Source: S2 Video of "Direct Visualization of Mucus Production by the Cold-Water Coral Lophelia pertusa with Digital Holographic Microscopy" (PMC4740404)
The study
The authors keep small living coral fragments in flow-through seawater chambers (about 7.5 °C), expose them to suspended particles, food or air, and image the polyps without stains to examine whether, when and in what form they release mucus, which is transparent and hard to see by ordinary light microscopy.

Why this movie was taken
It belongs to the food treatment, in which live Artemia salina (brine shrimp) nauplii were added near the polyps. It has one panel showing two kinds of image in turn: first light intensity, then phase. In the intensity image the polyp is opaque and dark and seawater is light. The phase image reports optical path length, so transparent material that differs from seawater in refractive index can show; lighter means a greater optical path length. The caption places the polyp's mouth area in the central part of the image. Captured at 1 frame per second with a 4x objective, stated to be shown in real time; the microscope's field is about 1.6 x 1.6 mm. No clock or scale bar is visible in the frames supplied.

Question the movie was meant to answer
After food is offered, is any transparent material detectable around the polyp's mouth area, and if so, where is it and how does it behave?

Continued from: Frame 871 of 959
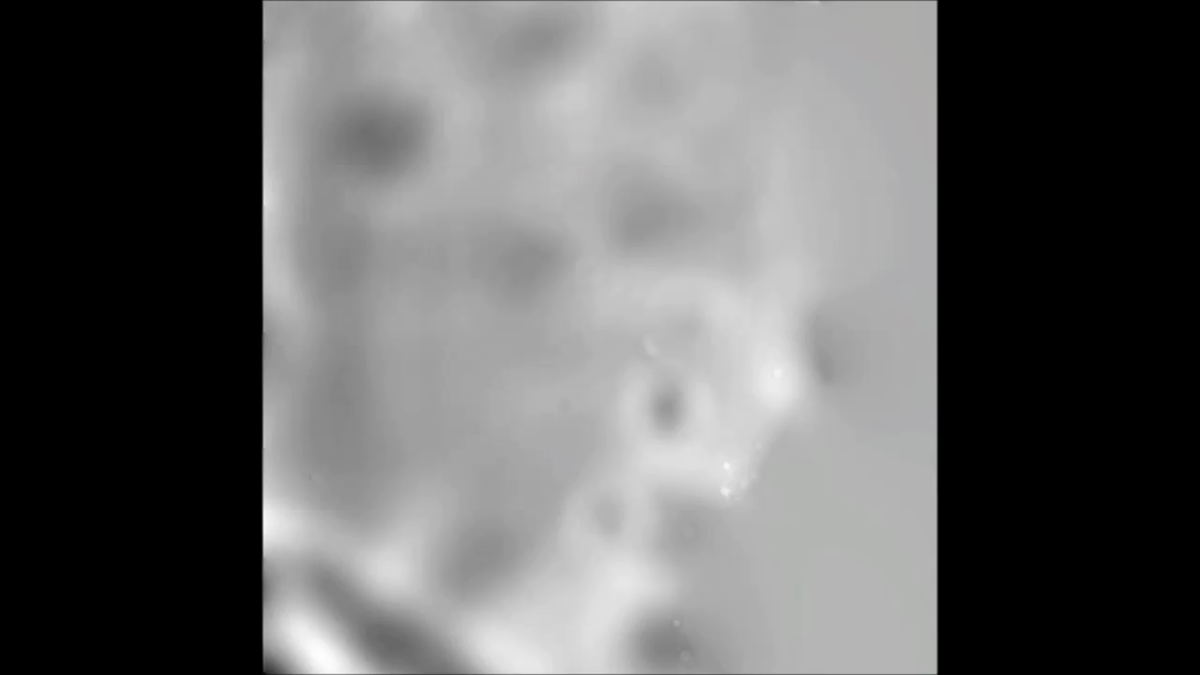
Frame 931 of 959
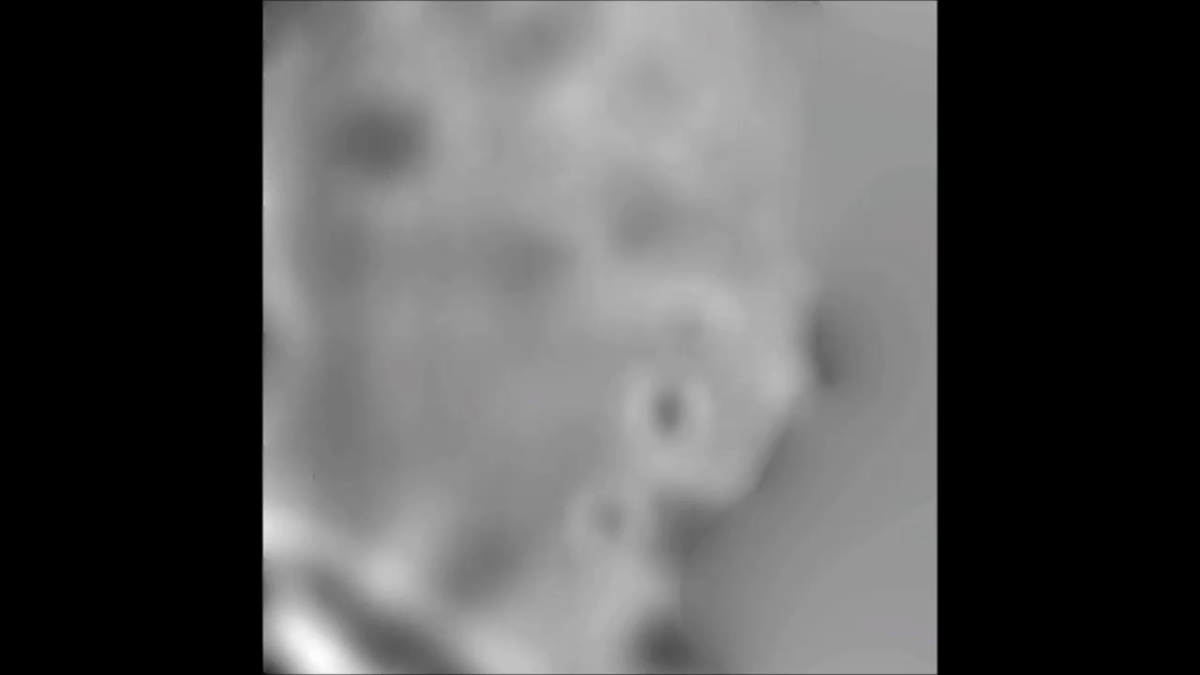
The polyp's oral margin looks empty of particles in phase, but it has not been shown to be clear. The matching intensity images, at 421 and 451, still hold blurred, ring-like granules beside the large lobe, about 0.1 mm past their earlier place, and only faint traces a second later. In those images the upper margin is sharper and the lobe's edge softer than before, so focus has shifted. Defocus therefore hides granules here as well as any real departure by flow or cilia, and neither swallowing nor a last mucus-bound movement can be claimed. The tissue shows no contraction.

The pale zone in the recess weakens together with the halo around a fixed spot nearby, while broad dark bands spread beside the lobe and over opaque tissue, where phase is unreliable. Relative to that halo it is still stronger than when the clump crossed it, so its fading is no evidence that a mucus layer thinned or moved away.

Overall, the cohesive clump, the ribbon linking the nearly transparent granule row and the brief strand near the lobe base are the best evidence for mucus. The pale zone is not, and no capture is visible.

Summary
The *Lophelia* polyp catches zooplankton with stinging tentacles. In corals generally, gland cells secrete a watery mucus gel that traps particles, and cilia move it (cilia and particle transport: PMC7200650). The movie holds 16 successive captures, about 16 seconds, shown first as intensity (frames 1-480) and then again as phase (481-959).

In intensity, granules and threads lay beside the margin (frame 1) and largely cleared by 121. A faint granule row then moved along the margin toward the large lobe at 0.04-0.06 mm/s. A compact clump left the tissue, travelled almost 0.5 mm to the lobe base in about four seconds (361), deforming without scattering, and a second later had lost its compact form (391). Only blurred remnants were left by 451, when focus had also shifted.

Phase repeats this: the granule row (601-721), the aggregate (751), its run to the lobe base (by 841) and its loosening (871). Swimming bodies, probably nauplii, passed. Cilia, chamber flow or both could drive transport. The margin did not contract, and no capture was visible.

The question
Partly. Nearly transparent material is detectable just outside the margin. The granule row barely darkens intensity but is bright in phase, where a continuous ribbon about 0.08 mm long links its grains (601-691). A thin strand near the lobe base (811) is partly invisible in intensity. The material moves along the margin as loose groups, a short string and one clump that coheres for about four seconds and then loosens. Mucus binding is likely, but gut material or unresolved grains could look similar.

The stationary pale zone in the recess is weak evidence: it brightens and dims with the phase over opaque tissue, so it is probably an artefact. Without a pre-food control or visible secretion, the movie cannot show that feeding triggered release.

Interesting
1. Successive particle groups share one route toward the lobe, but material near the tissue moves at 0.03-0.06 mm/s and material farther out at up to 0.2 mm/s. Drag at the surface under chamber flow, or a sticky mucus layer, could cause this; a ciliary tract is not excluded. For comparison, charcoal-laden mucus strings on the polyp's outer wall in this study's first movie move at only about 0.01 mm/s, if its scale is the same. Track beads with chamber flow stopped and reversed, then repeat with cilia reversibly inhibited.

2. Cohesion varies: the early specks thin out, while the clump holds together and then loosens at the lobe base. The polyp may package particles in mucus or expel gut contents. Cohesion is well supported; its origin and the cause of the loosening are unknown. Collect clumps for mucin or lectin staining and *Artemia* DNA assay, and feed labelled prey beforehand to mark gut material.

3. The visible margin does not contract or reach out while probable nauplii pass. Prey may need to touch tentacles, or this tissue may not take part in capture. The record covers only about 16 seconds, and tentacles outside the field could have responded. Image the whole polyp while presenting live prey, prey extract and inert beads, with and without contact.

